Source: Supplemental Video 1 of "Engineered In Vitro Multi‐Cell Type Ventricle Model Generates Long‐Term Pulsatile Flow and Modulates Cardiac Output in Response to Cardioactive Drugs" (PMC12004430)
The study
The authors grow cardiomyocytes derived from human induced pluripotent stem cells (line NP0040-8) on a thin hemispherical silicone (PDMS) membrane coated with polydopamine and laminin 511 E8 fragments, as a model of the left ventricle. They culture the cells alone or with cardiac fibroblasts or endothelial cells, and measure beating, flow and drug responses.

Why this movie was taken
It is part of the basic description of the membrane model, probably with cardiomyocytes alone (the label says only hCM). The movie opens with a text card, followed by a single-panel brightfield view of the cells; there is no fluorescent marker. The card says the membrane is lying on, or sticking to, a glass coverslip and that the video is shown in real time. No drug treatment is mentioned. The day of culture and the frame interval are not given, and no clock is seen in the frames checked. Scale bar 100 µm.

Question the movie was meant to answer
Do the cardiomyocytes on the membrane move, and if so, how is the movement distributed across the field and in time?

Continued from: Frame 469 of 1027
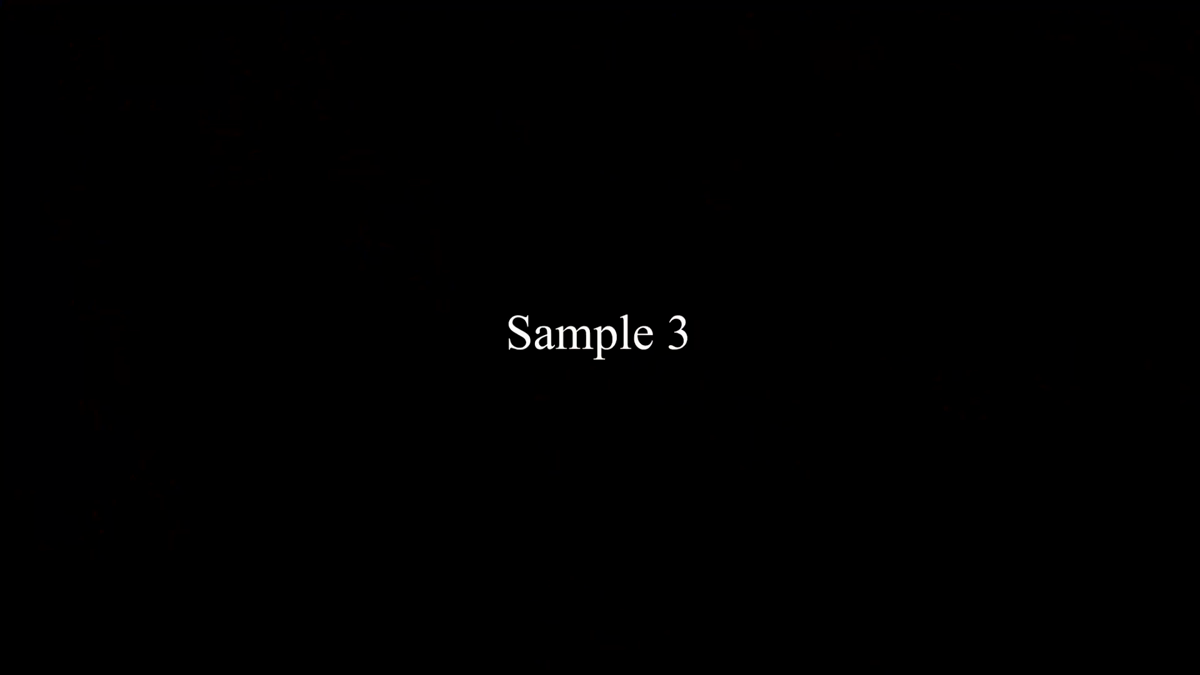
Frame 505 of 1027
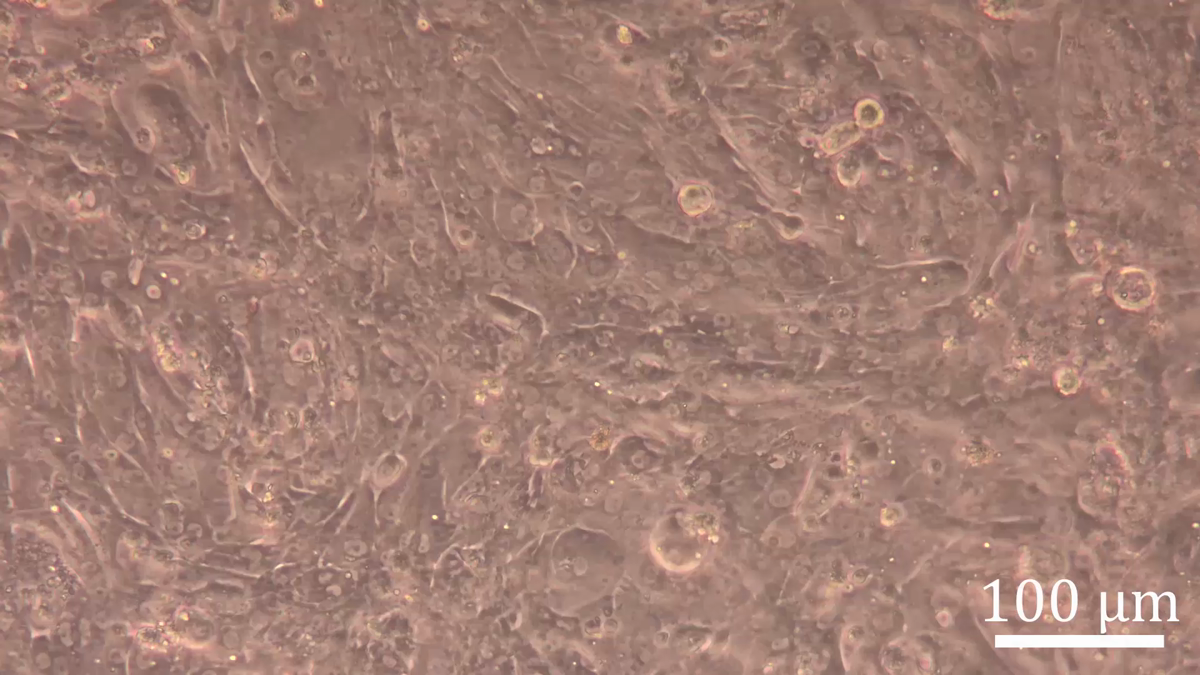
The third cardiomyocyte sheet is also attached and nearly continuous, and it looks more uniformly packed than the second: many small round nuclei lie close together with almost no bare membrane between cells. Elongated cells form local domains, slanting in one region, running side by side through the middle, and steeper at the opposite side of the field. Confluent elongated cells often align with neighbours through contact and shared tension, so this order probably arose within the sheet. If these cells contain aligned myofibrils, each domain would pull along its own axis, and opposing pulls could partly cancel.

A few broad, round, flat cells persist among them. A smooth-rimmed, roughly 40 µm sphere carrying a granular clump is probably a swollen, vacuolated or dying cell, though a fluid-filled blister is possible.

This is the first view of Sample 3, so it gives a reference position but cannot show whether the cells are beating.

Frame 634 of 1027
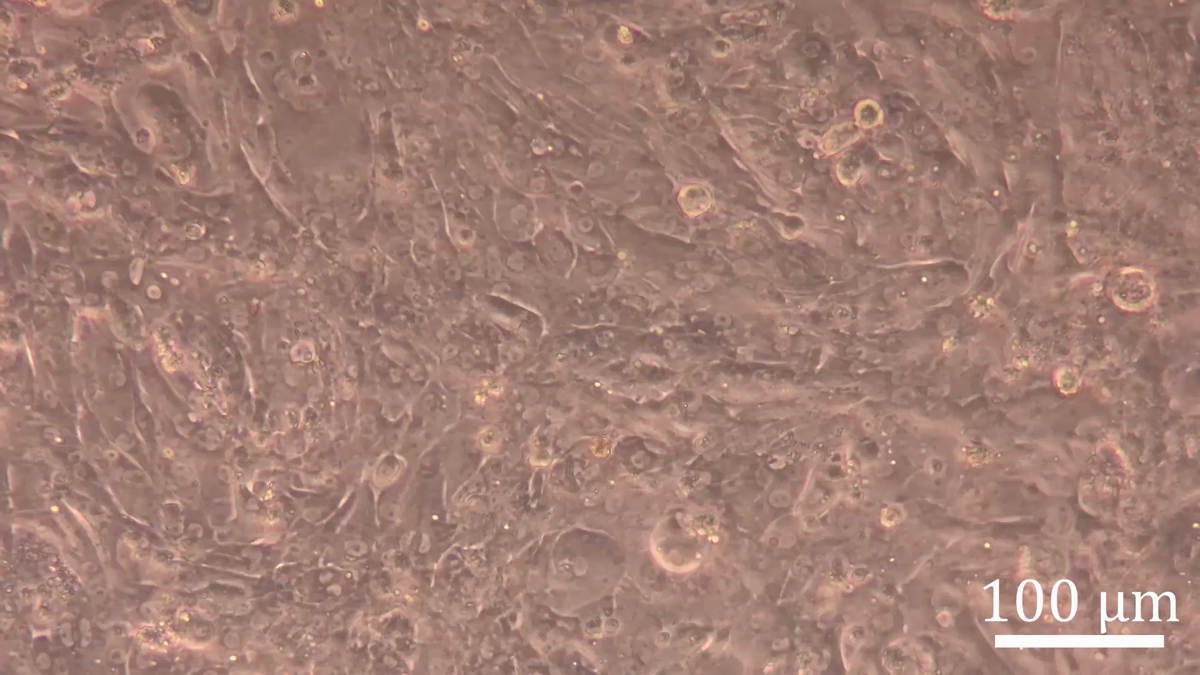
The third cardiomyocyte sheet beats as well, and more of it moves. Five contractions peak near frames 519, 543, 565, 589 and 613, with a sixth nearly at its peak by frame 634. They lie about 24 frames apart, near 45 a minute at the inferred 18 frames per second. About 13% of the field moves more than 0.5 µm per beat, compared with 5 to 8% in the first two sheets; the denser packing may help, but one sheet cannot show it.

The side-by-side elongated cells in the middle are displaced by about 0.6 µm, largely along their own long axis, and the steeper domain moves by a similar amount along its own steeper direction. Among the cells at the edge of the slanting domain, parts on different sides move toward one another, by up to about 1.2 µm, and then separate, as expected around a local centre of shortening. These opposed movements support the idea that domains pull along their own axes and partly cancel, so that little net displacement of the sheet remains.

The smooth-rimmed sphere is carried by only 0.1 to 0.2 µm and does not change size, so it sits over a quiet part or is loosely coupled to the beating cells.

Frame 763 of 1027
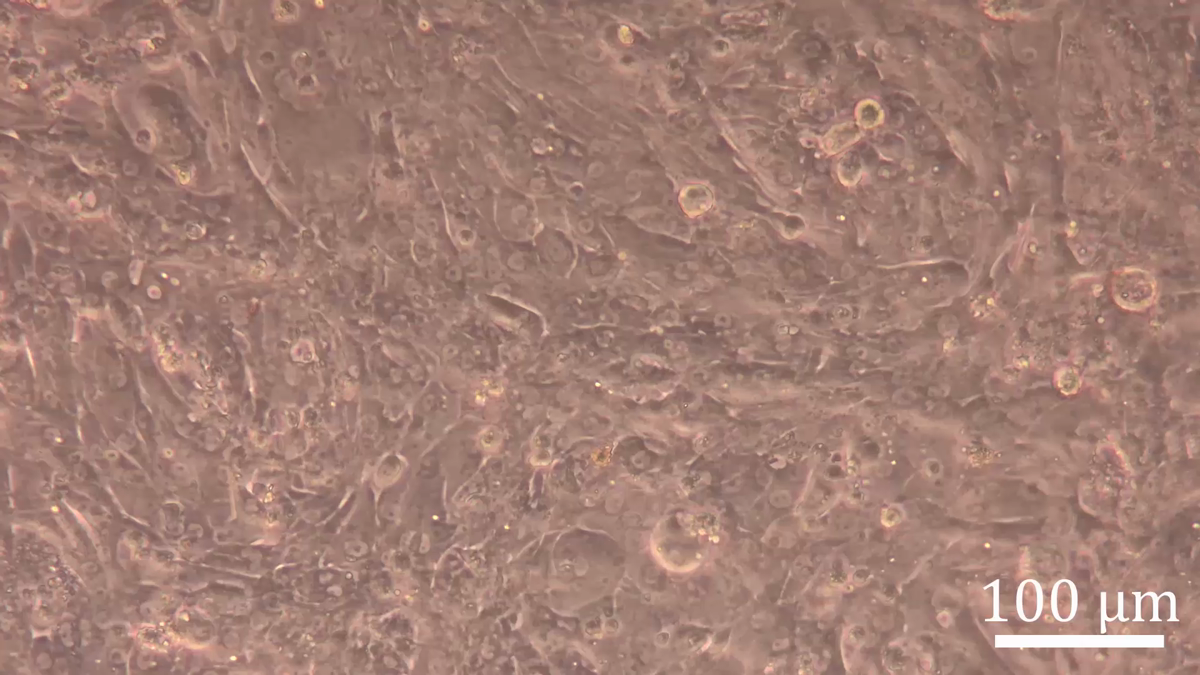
The third cardiomyocyte sheet keeps beating regularly, with six more contractions peaking near frames 637, 661, 685, 709, 733 and 755. The spacing stays close to 24 frames, about 1.3 seconds at the inferred rate, and the size of the movement is unchanged, so neither the pacemaker nor the contraction shows fatigue over these seven seconds.

On the side with the steeper cell domain, the small group of rounded cells, the branching elongated cell below it and the larger granular round cell all move by about 0.4 to 0.5 µm with every beat and then return. The rounded group is pulled sideways and the other two mostly up or down, so neighbours are drawn in different directions by the same beat. These shifts are small, but they recur in step with the rest of the sheet, which makes them real contraction or passive pulling by contracting neighbours. The upper part of this steeper domain is among the later places to reach its furthest point, by about two frames; this small lag more likely reflects unequal pulling among cells than slow electrical spread.

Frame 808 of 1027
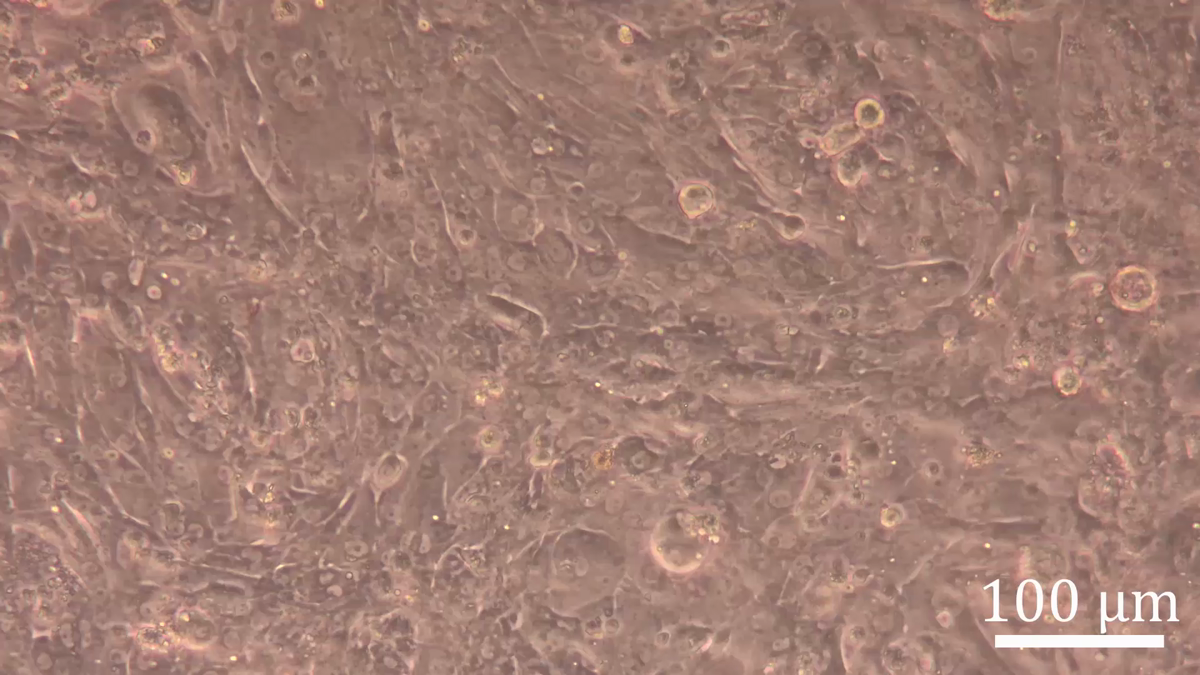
The third cardiomyocyte sheet contracts twice more, peaking near frames 781 and 805, and is just starting to relax at frame 808. The interval is about 2.5 seconds at the inferred rate, in line with the same rhythm of about 45 beats a minute.

On the side with the steeper domain, the rounded group, the branching elongated cell and the large granular round cell again shift by nearly half a micrometre and come back between the beats, while the steeper cells above them shift somewhat further. The pattern repeats so closely that the same contracting cells and the same anchors must be setting it each time. The amplitude has not declined over the view, so the small size of the movements is a steady property of this sheet on its glass-backed membrane and not a sign of failing contraction.

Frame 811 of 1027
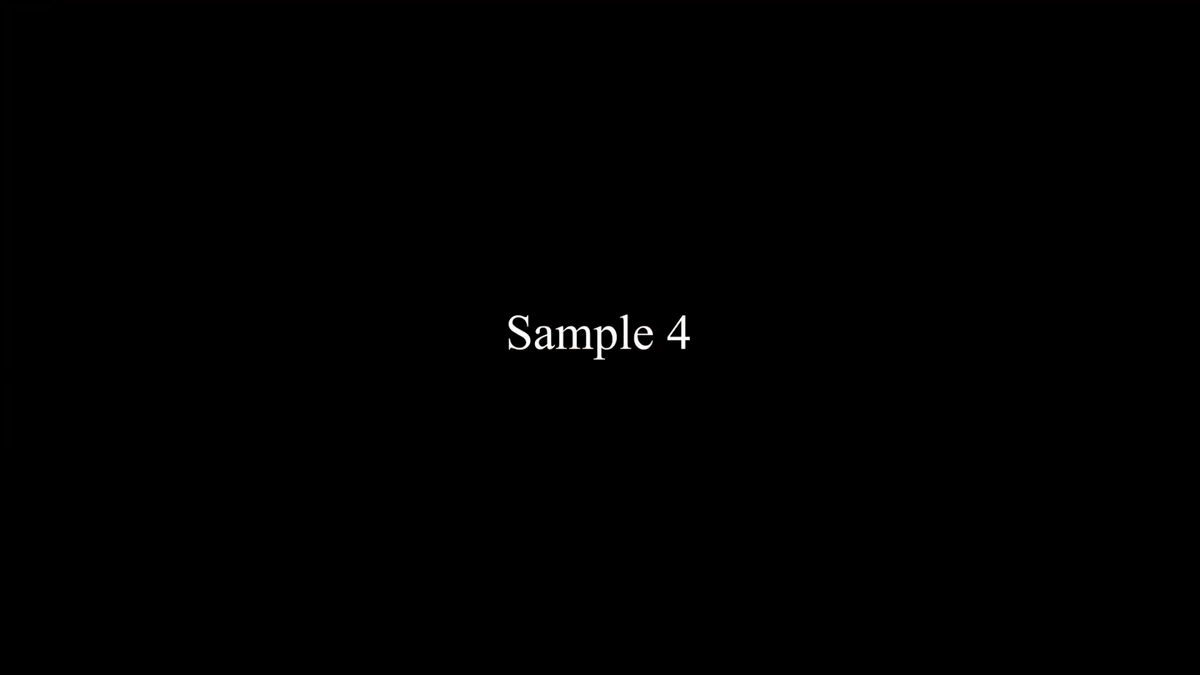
The third cardiomyocyte sheet leaves view while relaxing from its thirteenth contraction. The "Sample 4" card shows no cells, and the cut to it is not a physiological change.

Sample 3 was on view for about 307 frames, roughly 17 seconds at the inferred rate, and its beats stayed 22 to 26 frames apart throughout, a variation close to what can be resolved. Three sheets with different packing and alignment have now beaten at 45 to 48 a minute, so tissue architecture seems to affect where the sheet moves more than how often. The shared rate probably comes from a common temperature, cell batch or age, although whether the samples share a batch is not stated. Sample 4 could weaken this idea if it beats at a clearly different rate.

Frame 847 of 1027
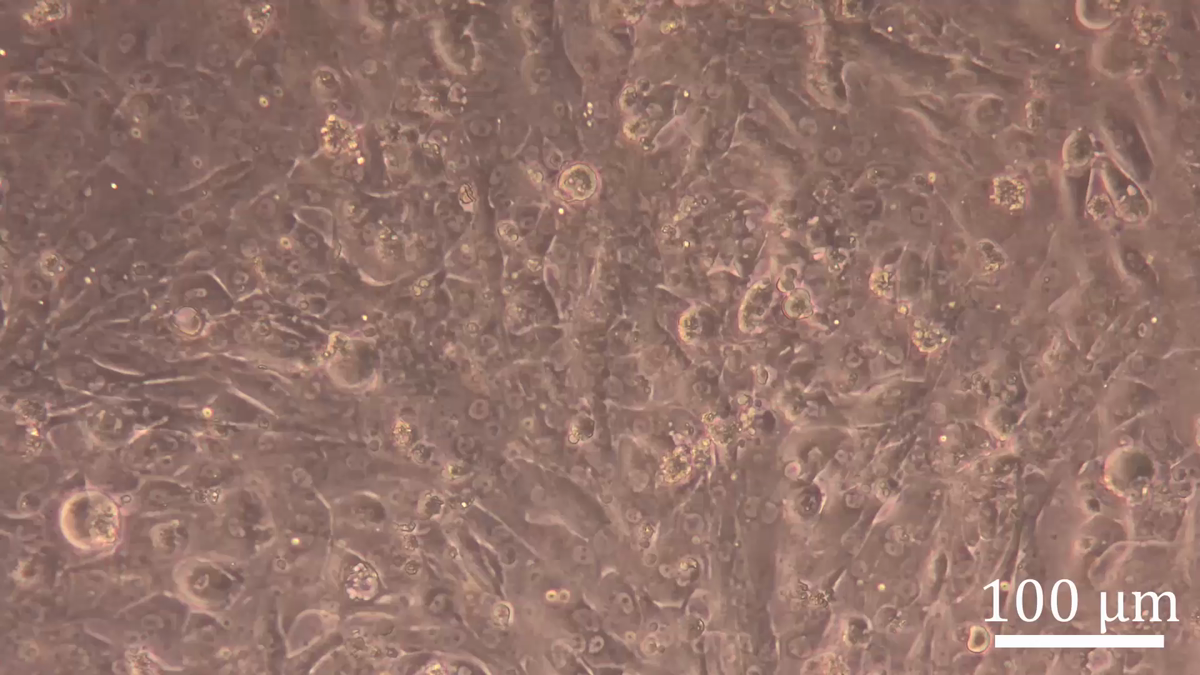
The fourth cardiomyocyte sheet is attached and nearly continuous too, so the laminin-coated membrane has supported adhesion in all four samples. Slender cells run side by side in one region, while the middle holds closely packed cells with small round nuclei and no clear shared axis. If the aligned cells contain myofibrils, their shortening would have a common direction that the middle lacks.

Rounded, refractile cells and granular clumps are plentiful, especially near the middle. They are probably dying cells and remnants still stuck to the sheet; monocultures lack macrophages to clear them, and they would be carried passively by any beat below. Smooth spheres of roughly 30 to 35 µm with granular contents resemble the one in Sample 3, so swelling or vacuolation is probably a recurring feature of these cultures, though fluid-filled blisters remain possible.

This first view sets a reference for where the cells lie but cannot by itself show whether they are at rest or in mid-beat, so it does not yet test whether this sheet shares the rate of the other three.

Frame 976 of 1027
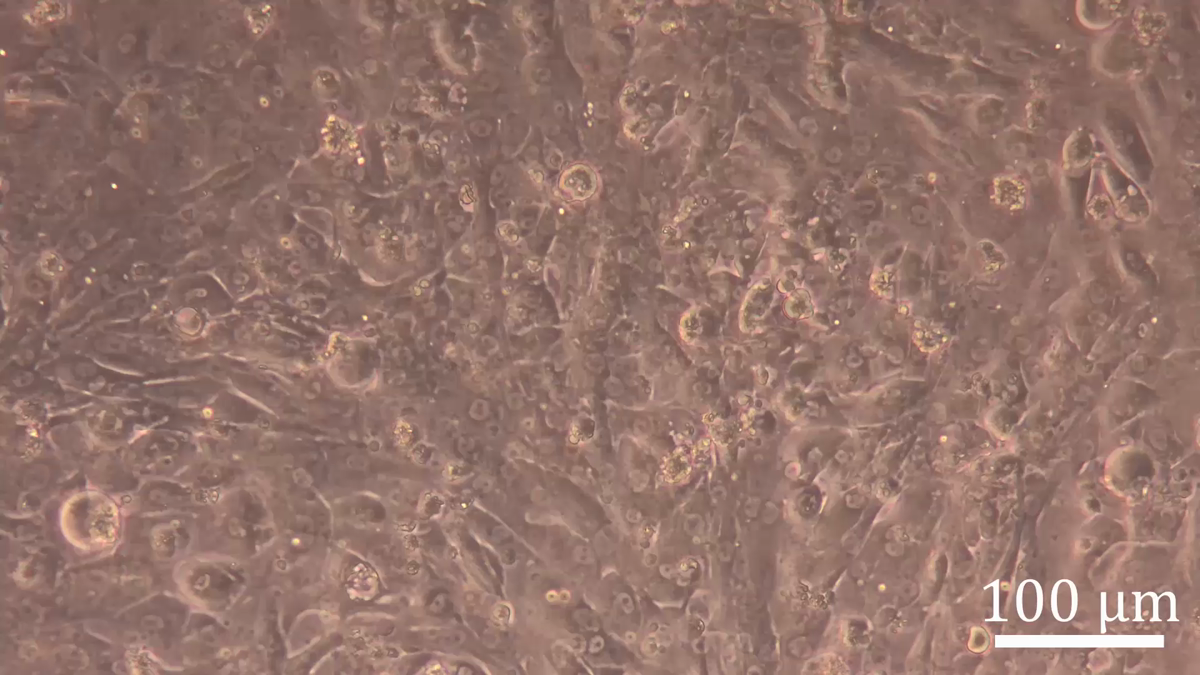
The fourth cardiomyocyte sheet beats in the same way as the others. Six contractions peak near frames 853, 875, 897, 919, 941 and 963, about 22 frames apart, or near 50 a minute at the inferred 18 frames per second; the first was already under way when the view opened. This is only slightly faster than the other three sheets, so a shared determinant of pacemaking remains likely.

The slender cells running side by side, where shared-axis shortening might have been expected, hardly move: the region as a whole shifts by less than 0.1 µm. They may be non-myocytes, cardiomyocytes whose pulls balance, or cells held firmly to the glass-backed membrane. The clearest movement, about 0.7 to 1 µm, is around a granular refractile clump beside the crowded middle and in a patch near the field edge; these two are displaced toward each other, as if tissue between them shortened. The large smooth sphere rocks by about 0.3 µm with each beat without changing size, so it is carried by movement of the layer it rests on.

Alignment alone therefore does not predict where this sheet moves. Positions return after every beat, which shows stable adhesion and elastic recoil.

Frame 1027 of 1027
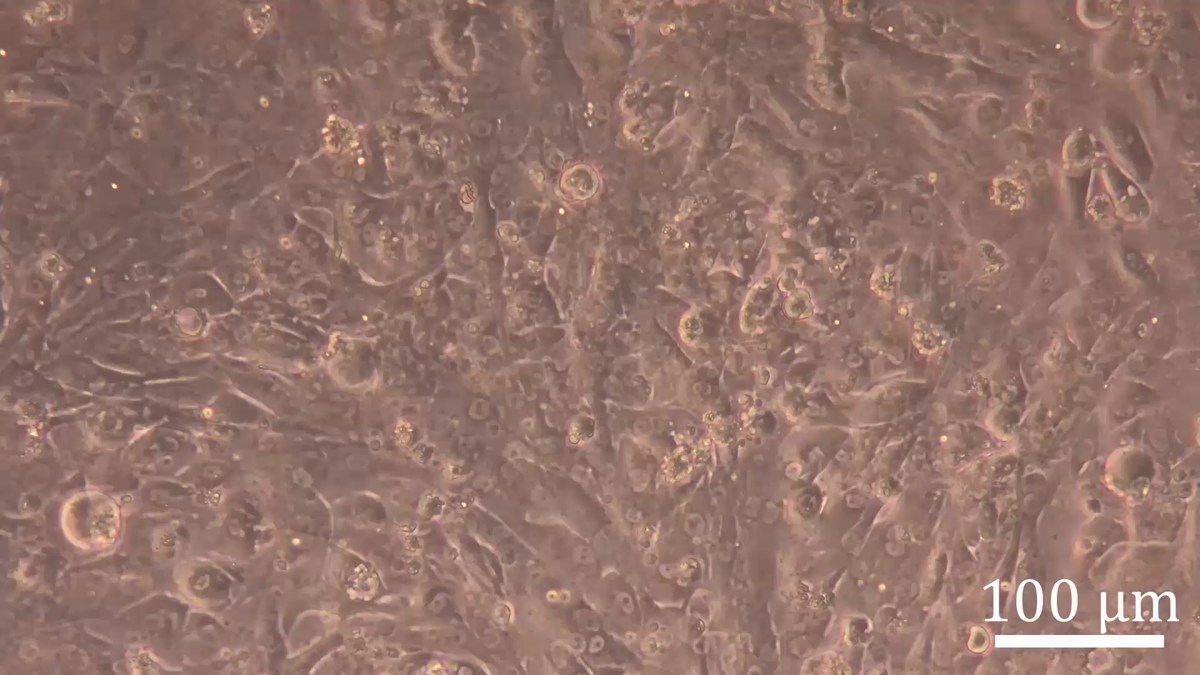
The fourth cardiomyocyte sheet ends the movie still beating. Two contractions peak near frames 983 and 1005, and a third is at or near its peak in the last frame, keeping the interval near 22 frames. The last view is therefore of shortened, not resting, cells.

In the crowded middle, the rounded cells and the fine edges between them move by about 0.2 µm and the granular clump below them by about 0.3 µm. These shifts are small but recur with every beat. The crowded cells reach their furthest point about two frames before the most mobile parts of the sheet and are nearly back while the clump is still displaced, a lag of 0.1 to 0.2 s at the inferred rate. As in Sample 2, unequal pulling between neighbours explains this better than slow conduction, though calcium or voltage imaging would be needed to show that the cells are activated together.

Across four samples the cardiomyocytes share a regular rhythm of about 45 to 50 beats a minute, with patchy movement that is mostly below half a micrometre and reaches one to two micrometres in a few places. Restraint by the glass-backed membrane probably contributes to the small size, but only comparison with a free membrane could show how much.

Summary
Human iPSC-derived cardiomyocytes adhere through integrins to laminin on the silicone membrane. In such cells generally, calcium influx triggers further release from the sarcoplasmic reticulum, and sarcomeres shorten; gap junctions can synchronise neighbours. Brightfield shows only the resulting displacement, which the glass beneath the membrane probably restrains.

The movie shows four separate, nearly continuous sheets: Sample 1 (about frames 93-253), Sample 2 (291-465), Sample 3 (503-809) and Sample 4 (847-1027). The frame rate is not given; about 18 frames per second would give the title cards round lengths of three and two seconds, and the views would then last about 9, 10, 17 and 10 seconds. All four sheets beat regularly and go back to the same positions between beats, so contraction is small and elastic while adhesion and resting tension hold. Architecture differed: mostly broad, flat cells in Sample 1, converging strands in Sample 2, locally aligned domains in Sample 3, and slender aligned cells beside a crowded middle in Sample 4.

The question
Yes, the cardiomyocytes move. In time, the movement is rhythmic: 7, 7, 13 and 8 resolved peaks in Samples 1 to 4, at mean intervals of 22.7, 23.0, 23.8 and 21.7 frames, or about 48, 47, 45 and 50 beats a minute at the inferred rate. Displacement builds over about 0.4 s, falls back over a similar time and is followed by a short pause. Beat size stays nearly constant within each sheet.

In space, it is patchy. Half of each field moves less than about 0.2 µm and only 5 to 13% moves more than 0.5 µm, with a few places reaching one to two micrometres. Moving patches share the same beat but point in different directions, and some peak 0.1 to 0.3 s apart. The common rhythm fits electrical coupling, though brightfield cannot separate that from passive pulling, nor show which cells generate force. The small movements do not prove weak contraction, because the glass probably holds the membrane.

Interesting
First, local movements oppose one another. The strand in Sample 2 is drawn from both sides toward a round cell, and parts of one domain in Sample 3 move together, whereas the aligned slender cells in Sample 4 hardly move. The displacements are clear; which cells shorten is not. Staining α-actinin with a fibroblast marker in the same fields after recording would show whether the moving places hold aligned myofibrils.

Second, patches within one beat peak at different times, most clearly in Sample 2. On glass, iPSC-cardiomyocyte layers show complex, multi-peaked movement although action potentials match, which a model explains by unequal cells stretching one another against rigid anchors (PMC9299844). That is likely here but unproven. Imaging voltage or calcium together with motion, on stuck and free membrane, would test it.

Third, smooth-rimmed spheres of about 30-40 µm holding granular clumps recur in Samples 3 and 4, and refractile cells and granular clusters remain on all four sheets. Some are carried by the beat, so they are attached. They could be swollen or dying cells, fluid-filled blisters or, for the clusters, living aggregates. Recurrence is fairly certain; identity is a guess. Membrane, caspase and viability dyes with confocal sections would distinguish them.

